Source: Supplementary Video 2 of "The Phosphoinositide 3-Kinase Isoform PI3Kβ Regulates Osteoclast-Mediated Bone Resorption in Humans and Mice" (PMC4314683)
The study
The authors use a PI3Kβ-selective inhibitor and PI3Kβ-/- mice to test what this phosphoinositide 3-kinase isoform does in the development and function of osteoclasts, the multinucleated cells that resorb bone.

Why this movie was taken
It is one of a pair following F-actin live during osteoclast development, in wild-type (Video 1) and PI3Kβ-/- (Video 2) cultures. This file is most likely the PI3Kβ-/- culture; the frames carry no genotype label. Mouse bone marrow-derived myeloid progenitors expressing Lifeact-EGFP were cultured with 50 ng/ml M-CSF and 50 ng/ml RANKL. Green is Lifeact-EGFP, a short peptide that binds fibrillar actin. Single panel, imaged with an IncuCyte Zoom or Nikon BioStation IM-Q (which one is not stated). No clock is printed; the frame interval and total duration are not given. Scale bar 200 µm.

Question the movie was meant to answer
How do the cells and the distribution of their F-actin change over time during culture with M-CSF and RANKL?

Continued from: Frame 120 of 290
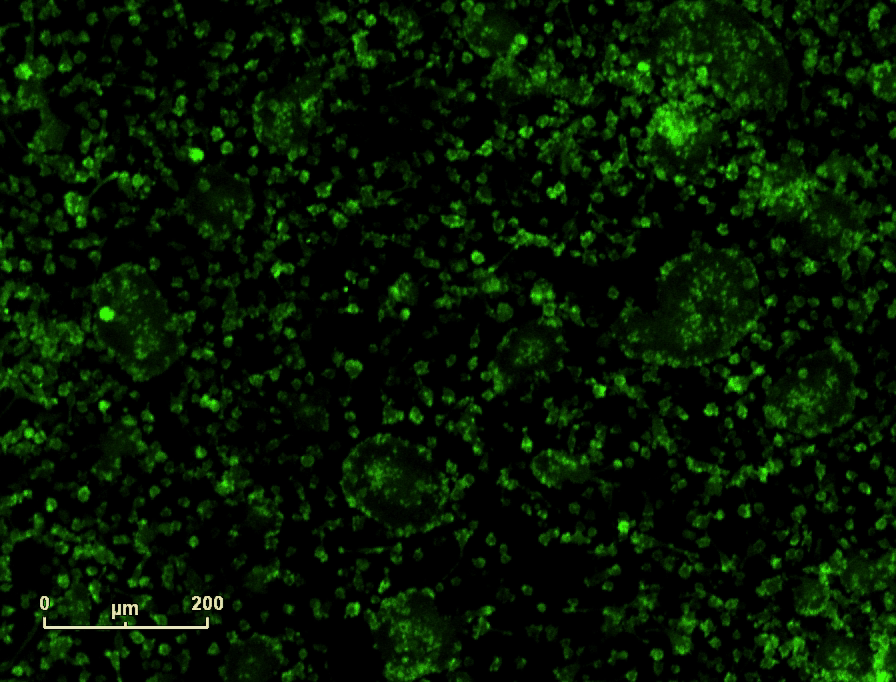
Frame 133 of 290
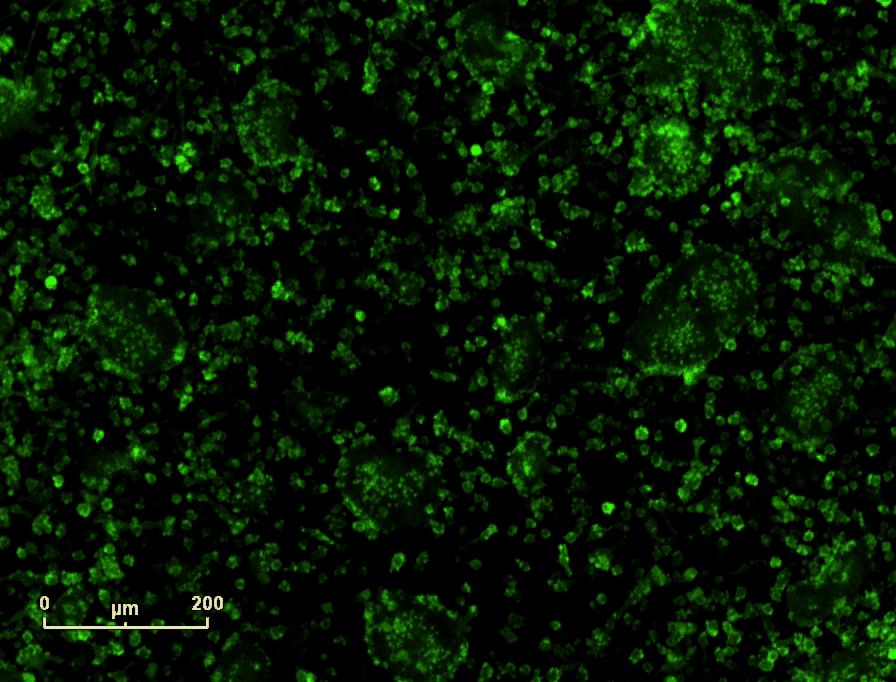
The giant right of centre is absorbing its lower-left extension into a broader body, while podosome patterns elsewhere are still being built and dismantled. The taper fills in by about frame 129, and the cell then settles into a tilted oval with no boundary across the former lobe, as expected if the captured neighbour's cytoplasm is now shared. Its edge foci persist, while internal foci split into two loose groups separated by a dimmer zone, suggesting local podosome turnover.

Above it, a bright aggregate resolves into a foci-rich body about 95 µm across. The dense aggregate to its right opens into broad, dim bodies, through fusion and spreading or simply as overlying precursors move off.

Sorting is not one-way: the oval cell below centre loses the clarity of its marginal arc. The bottom body re-spreads to about 125 µm with a dotted edge, so its compaction was temporary. No belt has closed.

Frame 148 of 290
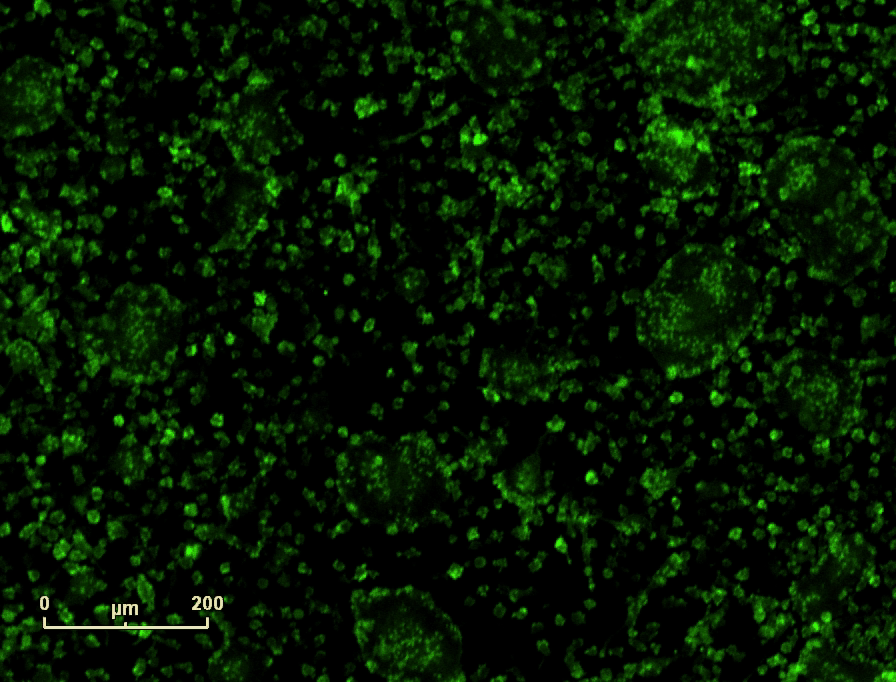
A second strong fusion candidate appears, while other giants round up and sort their podosomes outward. Far right, two dim bodies meet, and at about frames 136–138 bright, parallel actin bands line their contact. The bands break up by frame 140, and by frame 145 a nearly continuous contour encloses both, leaving a cell about 145 by 180 µm. Contact-zone actin that is lost as the outlines join fits fusion through a zipper-like structure, as suggested for the giant's lower-left neighbour, though one cell spreading under the other remains possible. The separate focus-rich patch in its upper part shows that actin has not yet been reorganised across the whole cell.

The giant right of centre rounds to about 150 by 160 µm, with fine foci around most of its edge and others flanking a dim interior. The left-hand cell also rounds, and by frame 141 it holds a dotted margin, a dim zone and a central cluster.

The smaller central cell has this arrangement too at frames 140–146, with a clear lower arc, so it is not limited to the giants. Its apparent stretch to about 115 µm at frame 148 comes mainly from a process-bearing neighbour that presses against its side from frame 147. No belt has closed.

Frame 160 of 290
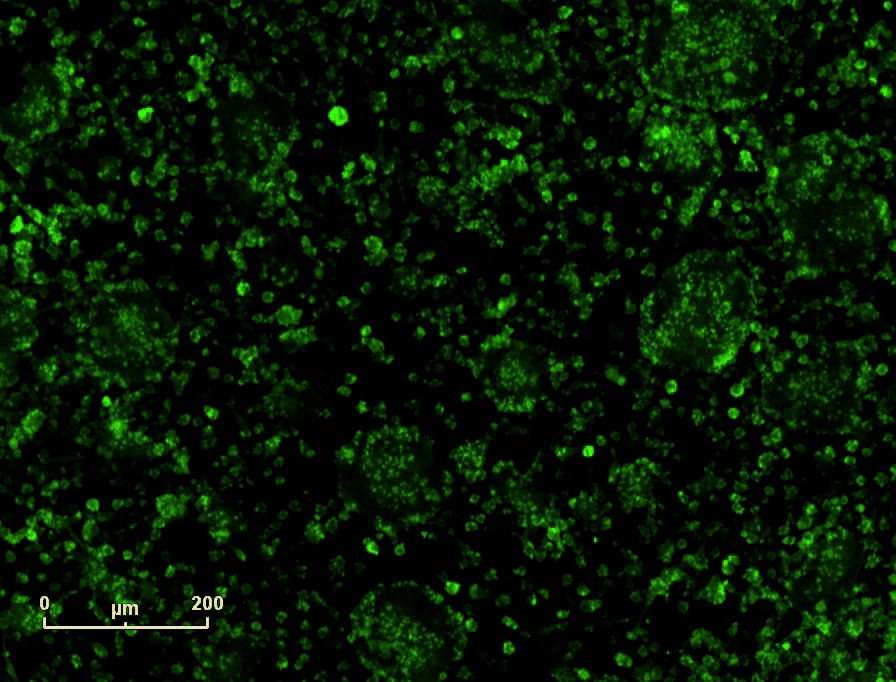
The giants are mainly turning over their adhesions, with marginal and central podosome groups repeatedly assembling and dispersing. On the left, the cell keeps returning to a dotted margin, a dim zone and a central cluster, clear again by frames 156–158, so this looks like a recurring intermediate. The oval cell below centre shows a similar outer arc at frame 150, then loses much of it as it rounds to about 115 µm with mostly internal foci.

The far-right candidate has not yet become uniform. Its upper focus-rich patch loosens but persists, its lower part stays dim with sparse foci, and by frames 159–160 a notch marks the left side of the junction. The two territories still move within one outline, so fusion remains likely, but actin sharing is incomplete and overlap is not excluded. At upper left, two dim bodies come together into one irregular body about 140 µm long; fusion is possible there as well.

The neighbour that had widened the central cell's outline loosens from it by about frame 156; the central cell itself measures about 80–90 µm, with a central cluster and a lower arc. The giant right of centre stays round, and no belt has closed.

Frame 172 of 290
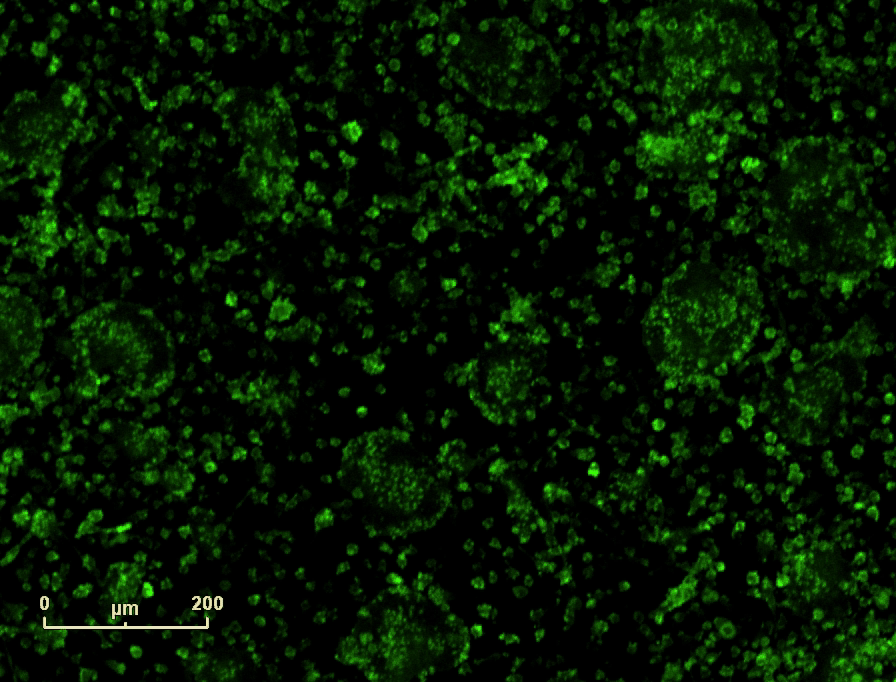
Podosomes in several giants are separating into an inner group and a marginal band, and the left-hand cell now comes closest to a ring. Its edge foci brighten on the lower right at about frame 164, fade, then return by frames 170–172 around most of the perimeter, with a dim zone inside and a central cluster. Each cycle probably reflects podosome turnover with outward sorting, but the margin is still dotted and gapped, so it is not a belt.

The oval cell below centre reaches the same arrangement as it re-spreads to about 130 µm: coarse central foci, a dim crescent and an outer arc. Near the top, a previously vague giant gains a dotted oval margin.

At upper left, the newly joined body stretches and bends as one focus-rich unit, making fusion likelier, although overlap remains possible. By contrast, the broad cell to the lower right of the main giant narrows to about 80 µm, probably by releasing adhesions.

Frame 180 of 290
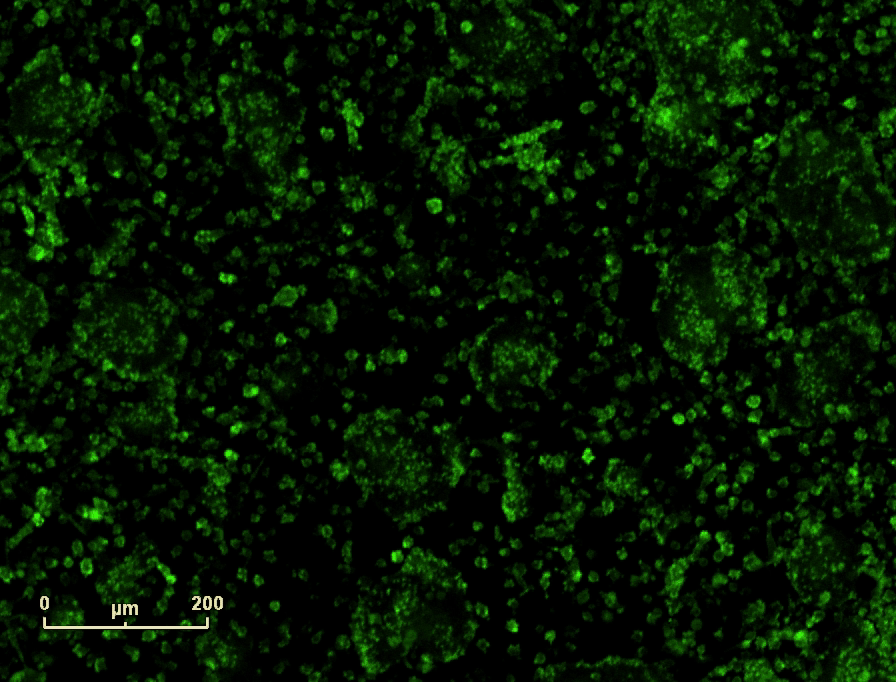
Podosome patterning is reversible at the scale of whole giants: several lose their outward sorting while the central cell sharpens its own. On the left, the cell that came closest to a ring loses its clear margin by about frame 176, leaving foci scattered through a roughly 110–130 µm body. The oval cell below centre loses most of its outer arc too. Podosome turnover without lasting stabilisation at the edge would explain both. The central cell spreads to about 105 µm and by frame 180 shows its central cluster, dim zone and gapped outer arc more completely than before.

At upper right, the large giant and the focus-rich body beneath it, still separate at about frame 172, press together and by frames 178–180 share one edge on their left side, with a waist between them. Early fusion is plausible, but close contact would look similar.

In the giant right of centre, foci separate by frame 177 into two groups flanking a dim zone, then its lower margin notches. Local adhesion loss and retraction are likelier than fission, since the halves stay joined above. To its lower right, the narrowed cell re-spreads to about 120 µm, so that retraction was temporary. No belt has closed.

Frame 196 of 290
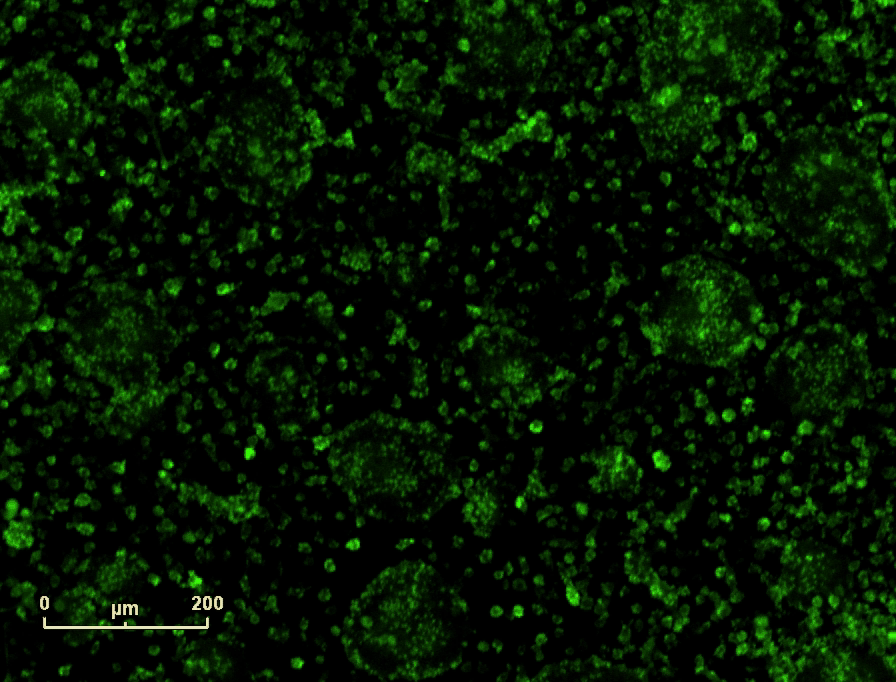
The main event is the upper-right giant taking in the focus-rich body beneath it. At frames 182–190 a waist separates the two; by about frame 194 the waist has filled, and by frame 196 one outline encloses them with foci on both sides of the old junction. Fusion is the likeliest reading, though nuclei and membranes are not resolved.

Other giants keep re-spreading and re-sorting podosomes outward. The ragged bottom cell smooths into a dome about 150 µm wide, with closely spaced Lifeact foci along much of its visible edge by frame 196, similar to the dotted margin it held at about frames 148–156; many foci remain inside and gaps persist. The giant right of centre fills its notch by about frame 186 and stays whole, supporting local retraction over fission. The oval cell below centre forms a dotted margin at frame 183, loses it by 188–191, then regains much of it as it spreads to about 155 µm. The central cell loses its arrangement and regains only a faint arc, so sorting remains reversible.

Beside the oval cell, an elongated, focus-rich cell draws in its long, club-ended process and rounds into a compact body about 60 µm long by frame 193, as expected when a rear adhesion releases. At upper left, the irregular joined body rounds up as one spread cell, strengthening the case for fusion.

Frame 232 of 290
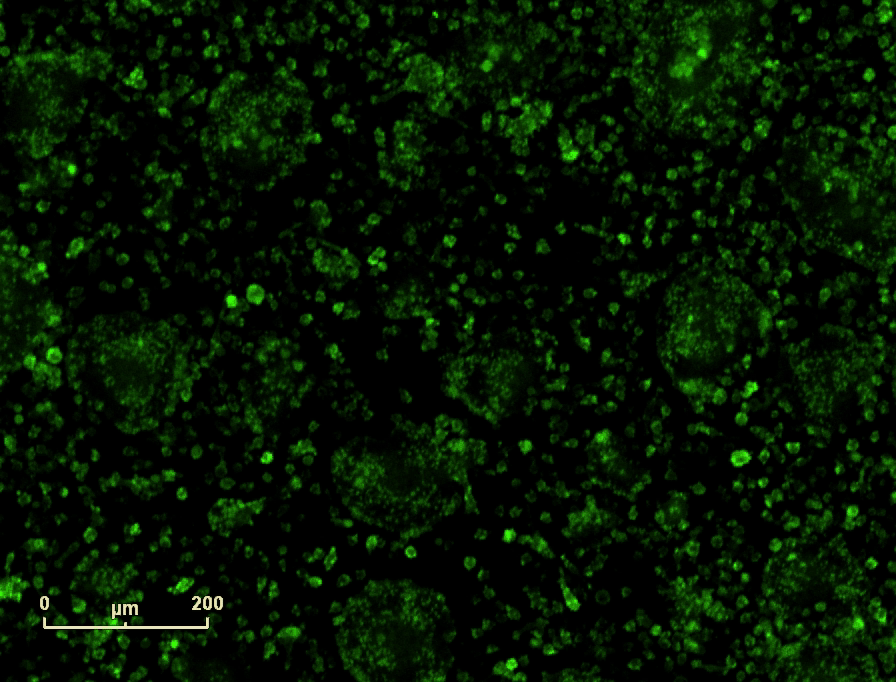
The giants are still taking up or capturing neighbours, and none stabilises its podosomes into a belt. At upper right, the merged giant loses its remaining waist by about frame 200 and keeps one broad outline, roughly 180 µm across, with foci spread through it and a bright internal patch, so it now behaves as one cell. The compact, focus-rich cell beside the oval cell below centre comes against that cell's right side by frame 220, and from frame 226 the two lie within one broad, irregular outline, about 185 µm long by frame 232. Fusion is plausible, but the dense foci at the upper right could still be attached neighbours, and the oval cell has meanwhile lost its dotted margin.

The giant right of centre gains a finer, more continuous dotted contour, with many foci still inside. The left-hand cell rebuilds its marginal and central groups around frames 217–226, then blurs again. The upper-left body narrows around frames 208–214 and re-rounds to about 130 µm, behaving as one cell. The bottom cell loses much of its convincing margin. If this is the PI3Kβ-/- culture, the repeated failure to hold podosomes at the edge is consistent with a stabilisation defect, but only the wild-type comparison could show that.

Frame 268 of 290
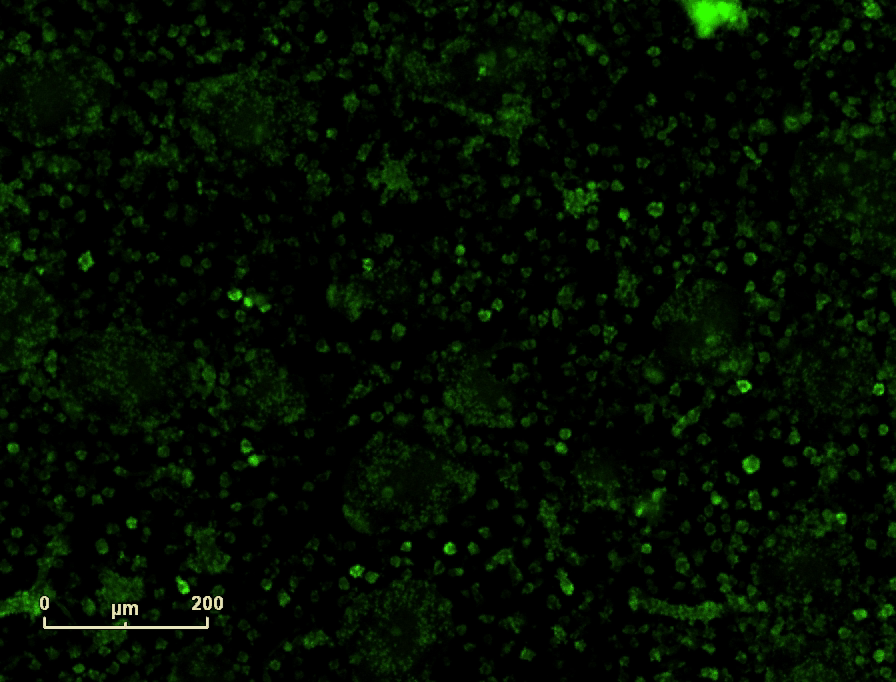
One giant abruptly loses its attachment, the most decisive change so far. At frame 247 the merged upper-right cell is still spread about 150 µm wide, with a bright central patch. Its lower edge peels back at frame 248, and by frame 250 it is a dense, Lifeact-bright mass about 55 µm across that leaves a nearly empty area, which precursors only slowly re-enter. Release of podosome adhesions with contraction would do this within three frames. The cell may be dying, but nothing here marks apoptosis, and traction-driven detachment is an alternative. It does not re-spread by frame 268.

The joined body below centre draws into one rounded outline by about frames 253–256 and then spreads to about 120 by 160 µm, with foci around a dim interior and no clear boundary to its former neighbour, strengthening the case for fusion. The giant right of centre narrows by frame 244, then re-spreads but loses its fine contour.

No giant forms a belt. A small cell at the right, however, closes a smooth, continuous Lifeact ring about 20 µm across at frame 266; it collapses at frame 267 and only a small ring reappears at 268. It resembles a miniature podosome belt, though a cortical rim in a briefly rounded cell is possible. From about frame 250 Lifeact in single precursors drops by roughly a third across the field, so bleaching, focus or expression could mask weak margins.

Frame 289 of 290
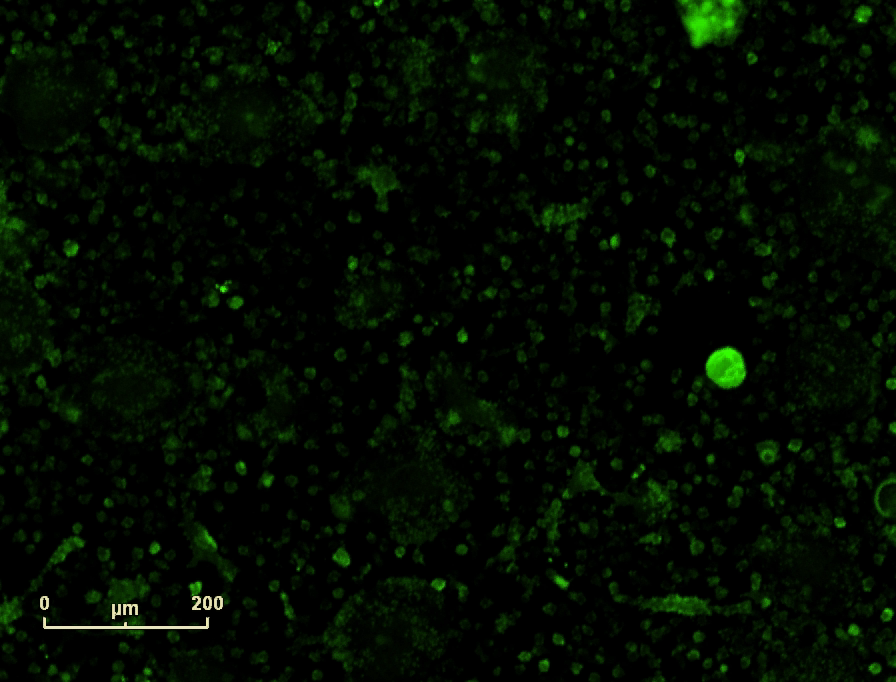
Two opposite things happen now: small cells close continuous actin rings, while a second giant lets go. At the upper right, the small cell rebuilds a smooth ring at frame 271, loses it, then holds a closed ring of about 25 µm from frame 277, which narrows after 280 and is gone by 287. At the right edge of the field, another ring appears by about frames 277–278 and enlarges steadily, its visible arc growing from about 37 to 50 µm high by frame 289 around a dim, nearly focus-free interior. A continuous rim that widens as the cell spreads fits a podosome belt in a small osteoclast. Only part of that cell is in view, and without a podosome marker a cortical rim remains possible. The foci-filled giants form no such rim.

The giant right of centre is still about 120 µm wide at frame 279, with foci around a dim interior. Its margin weakens by frame 285, it retracts at 287, and by 289 it is a smooth, Lifeact-bright ball about 50 µm across beside an empty patch. Rounding as one unit strengthens the case for fusion: if roughly spherical, the ball has the volume of dozens of precursors. Its brightness may come mainly from thickness. Loss of podosome anchorage with contraction is likely and death is plausible, but no marker shows it; the first collapsed cell remains compact.

The joined body below centre stays spread with fainter foci, while the central cell thins diagonally into a concave-sided strip.

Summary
M-CSF sustains myeloid progenitors while RANKL drives them toward osteoclasts. In other cultures, these cells fuse and sort podosomes from clusters into rings, then a stable peripheral belt (PMC1779809). Here times are frame numbers, as no interval is given.

At frame 1 most cells are compact and mononuclear-sized, with cortical Lifeact. Through frame 63 they migrate and exchange contacts while a few broad cells persist and spread. From about frame 62 giants grow by probable fusion with neighbours: below centre (62–66), on the left (86–107), right of centre (to 105, then 108–113), far right (136–145) and upper right (172–200). At two of these contacts an actin-rich seam disappears as the outlines join. Foci that are probably podosomes collect at giant margins from about frame 78, and until frame 232 several giants build, lose and rebuild marginal arcs, often around a dim zone and a central cluster. No giant closes a belt. Closed, continuous rings appear only late and only in small cells (frames 266, 271 and 277–289). Two spread giants collapse abruptly, at frames 248–250 and 285–288, while Lifeact dims across the field. Many small cells remain unfused throughout.

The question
The movie answers it largely. Mononuclear-sized cells with cortical actin give rise to, or are joined by, giants filled with discrete foci (frames 1, 63, 110). These foci sort outward reversibly (frames 110, 172, 180, 196) without becoming a belt; only small cells close rings, one briefly and one still enlarging at the field edge at the end (frames 266–289). Late giants round up (frames 250, 289).

The paired movie, presumably wild-type but also unlabelled, differs strikingly. Small closed rings are present by about its frame 45, enlarge into thin continuous belts around cells over 100 µm wide by frame 90, and enclose a cell nearly 400 µm wide by frame 240, although some foci-filled giants persist beside them. If this file is the PI3Kβ-/- culture, the isoform is not required for giant formation or initial sorting, but belts form late and rarely without it. A further movie of the paper agrees: a mature belt breaks into scattered foci after the PI3Kβ inhibitor TGX221, while with vehicle it persists.

Fusion is inferred from shared outlines, lost seams and coordinated shape changes, because nuclei and membranes are not resolved. One field per condition, unstated intervals and late dimming limit the comparison.

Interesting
1. Giants revisit one actin pattern: central cluster, dim zone and gapped outer arc (left-hand cell, frames 141–172; central cell, frames 140–180). Sorting may start repeatedly but lack stabilisation. I am confident of the recurrence, unsure of the cause. Faster, higher-resolution imaging with vinculin, microtubule perturbation and PI3Kβ re-expression would test it.

2. Continuous rings arise in small cells, not by completion of the giants' marginal arcs, and belts in the paired movie also first appear as small rings. Belt formation may be a switch a cell makes early, after which it grows with the belt in place. Rounded cells with cortical actin are an alternative for the rings here. Tracking ring-bearing cells with a podosome marker in both genotypes would test it.

3. Two giants collapse within a few frames after long spreading. Apoptosis, failed adhesion or contractile detachment could explain this. Belt-bearing giants in the paired movie also collapse late as its field dims, so collapse need not reflect belt failure or loss of PI3Kβ. Live caspase and membrane-integrity reporters, with ROCK or caspase inhibition, would separate the causes.

4. Growth is concentrated in a few giants while surrounding precursors stay small, and some contacts come apart (frames 34–44). Existing giants may be favoured fusion partners, or few precursors may be fusion-competent. I hold this moderately, as fusion is unproven. Mixing differently labelled precursors with nuclear markers, and tracking DC-STAMP expression, would test it.

